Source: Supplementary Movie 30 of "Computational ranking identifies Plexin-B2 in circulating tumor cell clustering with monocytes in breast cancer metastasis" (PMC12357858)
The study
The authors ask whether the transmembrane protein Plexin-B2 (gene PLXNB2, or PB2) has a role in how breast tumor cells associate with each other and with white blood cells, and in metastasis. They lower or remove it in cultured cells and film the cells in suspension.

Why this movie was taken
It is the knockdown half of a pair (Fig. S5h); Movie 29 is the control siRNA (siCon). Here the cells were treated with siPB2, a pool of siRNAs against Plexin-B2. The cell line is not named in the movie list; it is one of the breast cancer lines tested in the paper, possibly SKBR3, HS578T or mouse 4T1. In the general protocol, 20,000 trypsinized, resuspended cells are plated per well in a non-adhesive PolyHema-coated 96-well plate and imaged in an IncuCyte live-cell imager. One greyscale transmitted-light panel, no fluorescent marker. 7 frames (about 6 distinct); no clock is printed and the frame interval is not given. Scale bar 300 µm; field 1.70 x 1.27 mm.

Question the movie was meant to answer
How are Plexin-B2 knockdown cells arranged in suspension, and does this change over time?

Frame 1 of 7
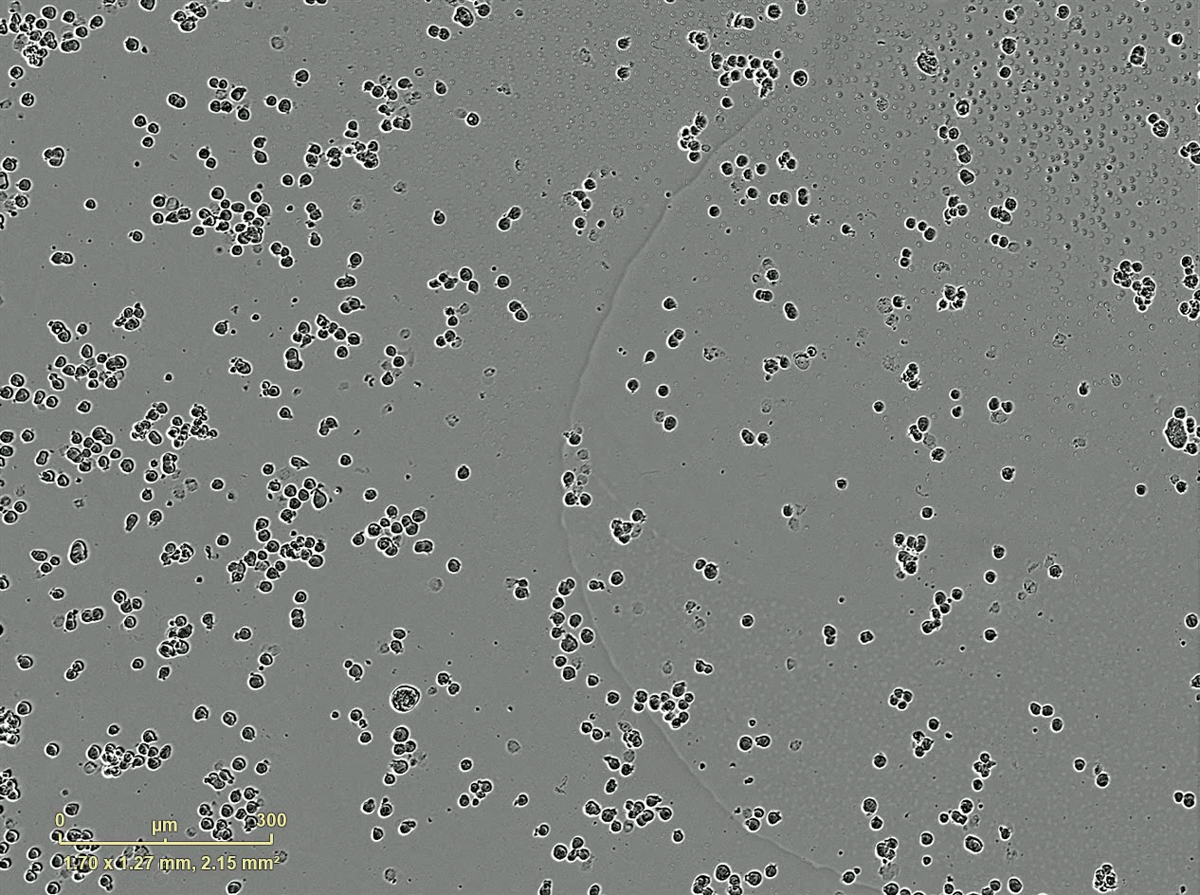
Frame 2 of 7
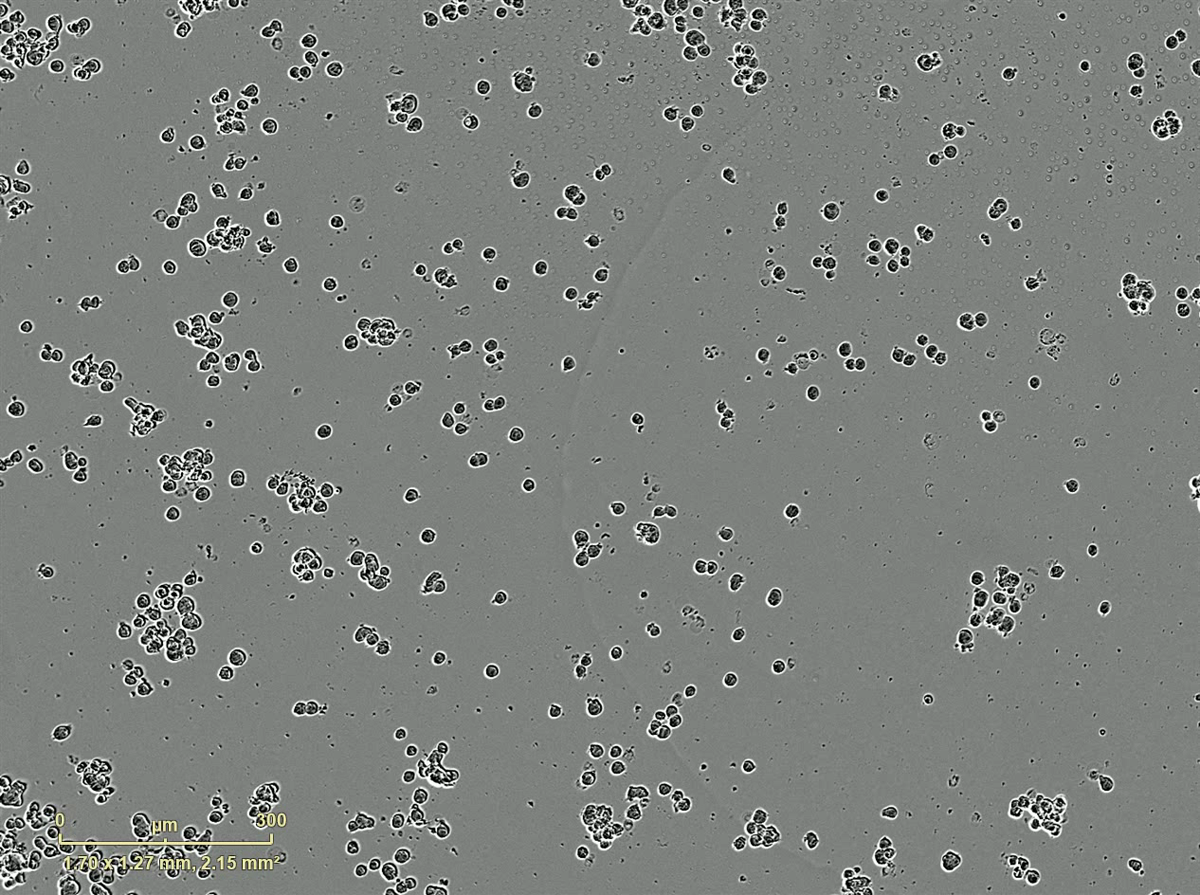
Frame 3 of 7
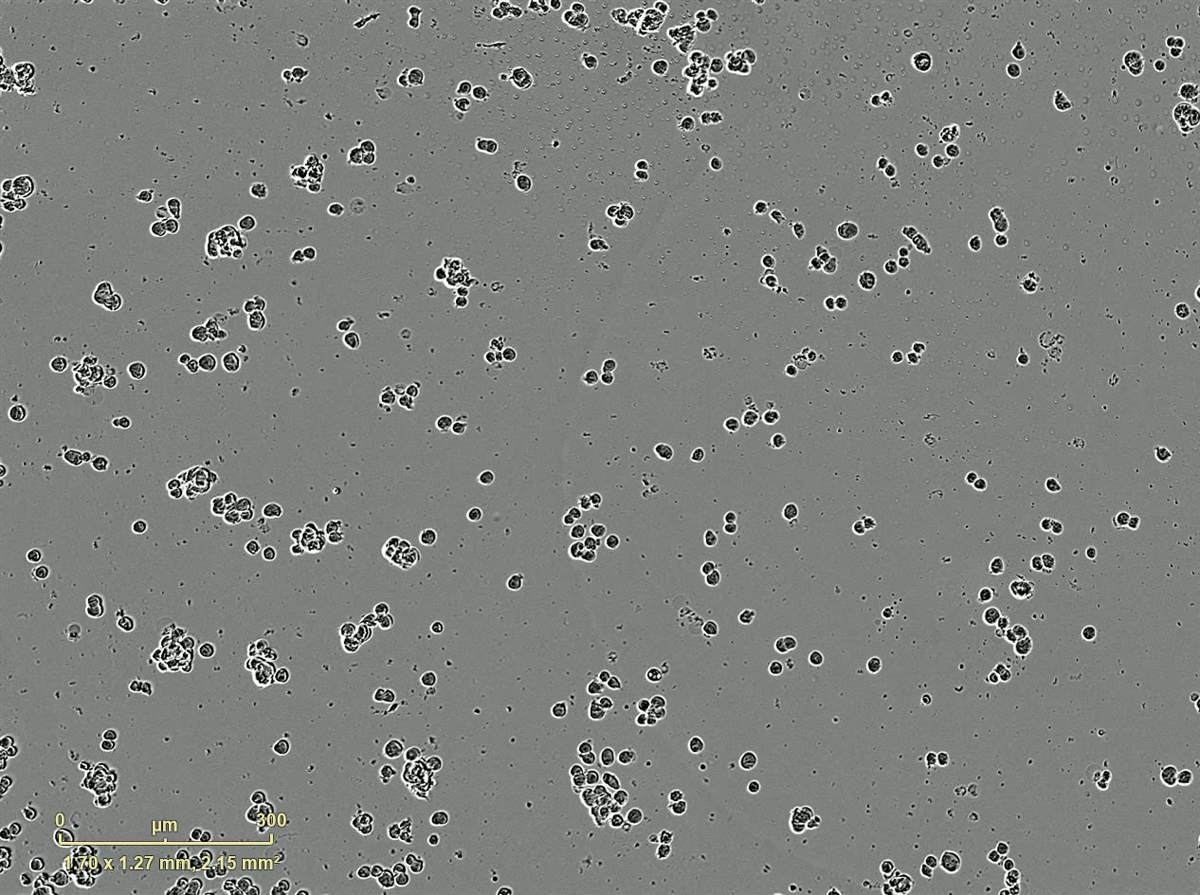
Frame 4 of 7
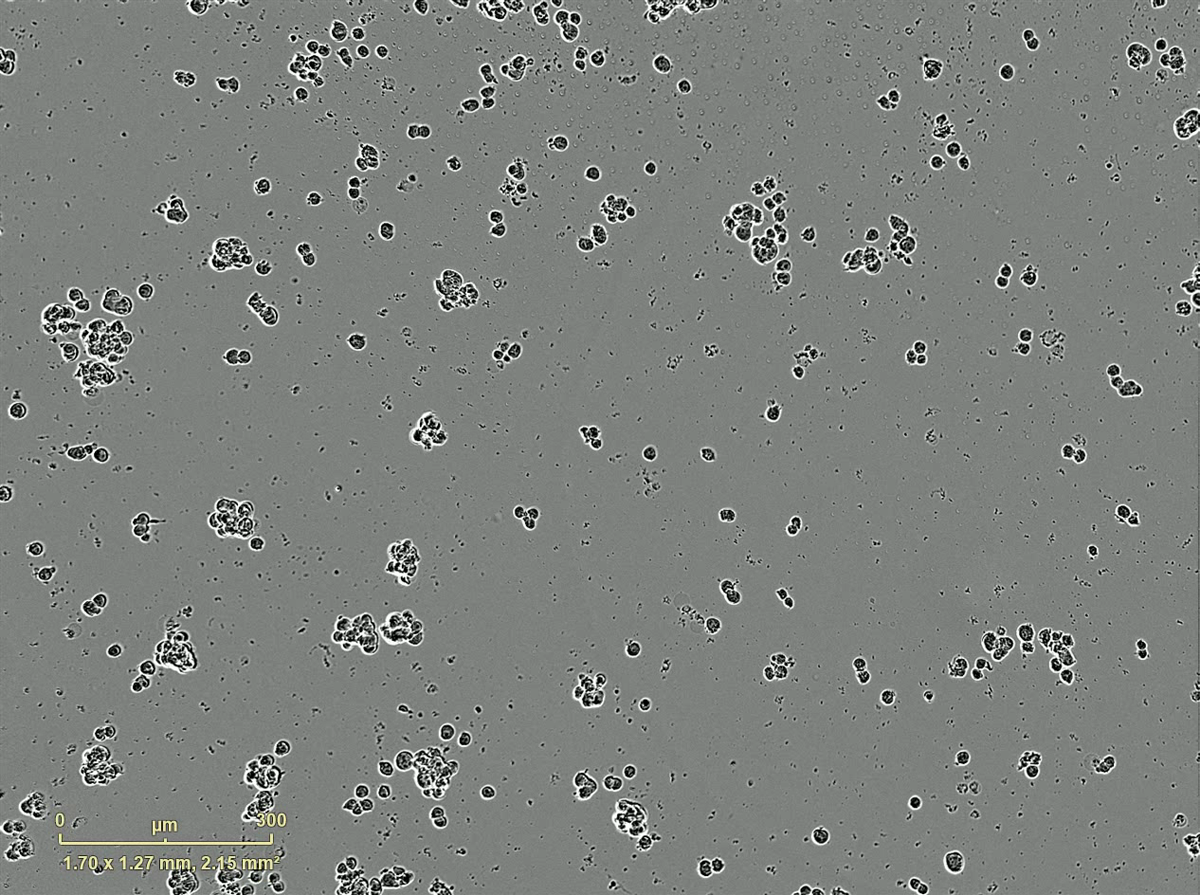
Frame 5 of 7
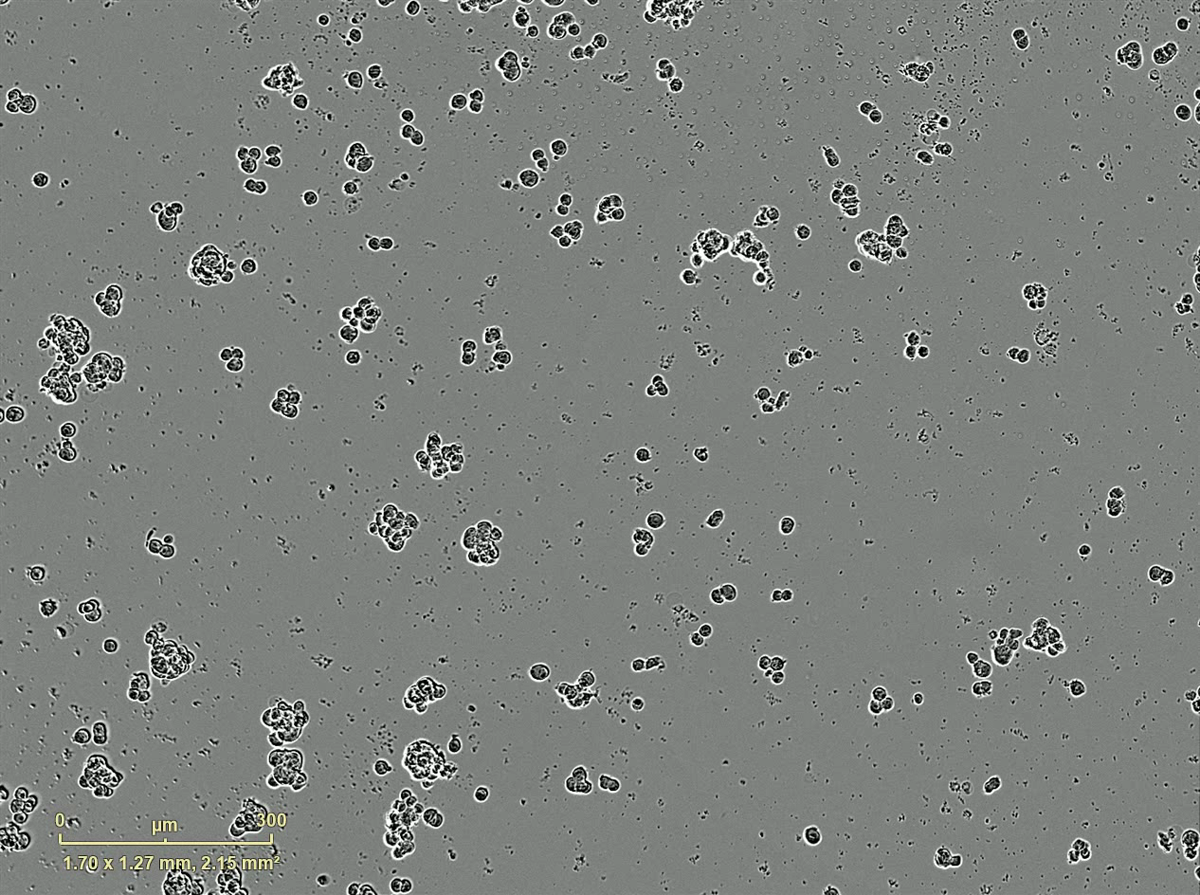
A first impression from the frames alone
Plexin-B2 knockdown cells cluster but stop at small knots instead of building one large aggregate. Seen: singles and loose groups become discrete knots about 60 µm wide, and a few join into bodies about 90-130 µm long. No field-scale aggregate forms. Per the earlier summary, clusters above 5,000 µm² hold about 14% then 9% of visible cell area here, against about 4% rising to 44% in siCon by frame 6. Inference: first sticking survives the knockdown, while growth by cluster-cluster joining is limited. That would place Plexin-B2 at the gathering or coalescence step rather than at initial contact. Caveats: this is one field, the interval is unknown, visible cell area falls, and knockdown is not shown.

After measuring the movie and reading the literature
Knockdown cells form small knots that stop growing
In this one field, mouse breast cancer cells with less Plexin-B2 gather into small tight knots but make no large mass, a size plateau the paper already plots; where local crowding is equal the knockdown cells clump as much as controls, so the film does not show that joining of clusters is the step that fails.

What could not be tested comes first: joining rate, replicate wells and whole-well counts are not available, so no cause can be assigned. The nearest available test, density-matched tiles, came out mostly against the reader's joining step.

The first reader saw Plexin-B2 knockdown cells gather into small knots without a large aggregate, and proposed that Plexin-B2 acts at gathering or joining rather than first contact.

The description holds in this one 4T1 field. Bodies above 5,000 um2 hold 15% of knockdown cell area at frame 1 and 10% at frame 6, with no trend; in control, 3% to 40%, and 58% by frame 9. The movies have six and nine distinct frames, so times may not match. The largest final body is smaller with knockdown in 3 of 3 pairs, but a stop at small knots is seen only in 4T1.

The joining inference is not supported. Cell area falls by a third in the knockdown field and rises by nearly half in control, where cells line up in bands. In tiles of equal cell cover up to 0.15, frames 4-6, knockdown has a large body in 9 of 22 tiles and control in 4 of 15. The control excess sits in denser tiles: 7 of 8 against 1 of 2 at cover 0.15-0.20, and 8 of 8 above 0.20, where knockdown has none. Those counts speak for control, but cover is itself partly a product of clustering, and only two knockdown tiles are that dense. Supply is not everything: by control frame 4 the contrast is twofold with only 11% more cell area. At least one pair of knockdown knots appears to join. HS578T knockdown reaches the same share in large bodies, with a largest body half the size.

Knockdown knots look stacked while control bodies are partly loose sheets; at frame 2 the stacked fraction is 0.24 against 0.05. HS578T does not repeat this and late values are inflated by debris, so it stays a lead.

The source already reports smaller clusters in five models and plots the 4T1 plateau in Supplementary Fig. S5i; Fig. 3 shows flat curves in other models and rescue in MDA-MB-231. Elsewhere Plexin-B2 loss gives larger, weaker stem-cell aggregates or more adhesive glioblastoma cells.

Verdict: reduced clustering overall, with unequal local supply in this pair (about 70%). A weaker gathering of cells (about 12%) stays untested; a joining-specific defect is unlikely (about 8%).

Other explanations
1. Coalescence-specific defect (reader): about 0.08. For: knots by frame 3, flat size share; control ahead at cover 0.15-0.20 late, 7/8 versus 1/2 tiles. Against: no deficit at cover 0.07-0.15 (9/22 versus 4/15 tiles); at least 1 apparent join; HS578T siPB2 reaches a >5,000 um2 share of 0.79 versus 0.82 in control, though the largest body is 42 versus 83 x10^3 um2; S5i plots fewer clusters (about 13 versus 27 per well at 6 h), where a pure joining block predicts more - suggestive only, since counts near 0 at 0 h hint at a size floor.
2. Gathering defect (reader's other option): about 0.12. For: few late dense tiles in siPB2. Against/untested: control bands could equally be flow or well position; 1 field per arm.
3. Supply/drift alone, no Plexin-B2 effect in this field: about 0.10. For: -33% versus +47% cell area; control band stays at about the same place from frame 3. Against: early contrast at near-equal area; replicate wells in the paper.
4. Tighter early packing as a Plexin-B2 effect: see novel case; 1 of 2 pairs tested.
5. Death or debris: fine debris increases by eye; S5m reports no 4T1 viability difference. Minor.

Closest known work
Nearest: PMC12357858 (source; opened): same assay, same result, siPB2 gives smaller 4T1 clusters with a plateau. Left as new: only the step assignment, which is not supported.
PMC8517024 (opened, passages): Plexin-B2 KO human embryonic stem cells gather into small clusters in 2D colonies, but in low-adhesion culture at 48 h form LARGER, irregular, less cohesive aggregates. Differs: opposite floating-aggregate size, cell type, time scale.
PMC7846610 (opened, passages): glioblastoma stem cells lacking Plexin-B2 disperse less from 3D aggregates (more adhesive). Same direction as tight 4T1 knots; different cell and assay.
PMC8358026 (opened, passages): same lab, siICAM1 reduces MDA-MB-231 clusters in this assay; different gene.
PMC8616495 (opened, passages): aggregation kinetics in 25 lines, separating early area from circularity (compaction); no Plexin-B2 in the passages read.
PMC1215486 (search abstract only): plexin-B2 and B3 mediate calcium/magnesium-dependent aggregation by homophilic binding.

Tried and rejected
Repeated frame 7 excluded. Threshold dependence: contrast survives. Hole-filled masks count gaps as cluster in control, so replaced by touching and loose-merge masks. Frame-to-frame correlation too low (0.11-0.61) for tracking, so no joining rate or coagulation fit. Packing score: three thresholds, size-matched, and single-size objects; in siPB2 the single-object score rises from 0.09 to 0.27, exposing late inflation. Packing as a general effect: rejected after HS578T, 0.24 versus 0.23 at frame 2 and 0.39 versus 0.40 at frame 7. Density-matched tiles run as the nearest available test of the reader's refutation; no siPB2 tile above cover 0.20 after frame 1. MDA-MB-231 fluorescence has uneven background, used for sizes only.

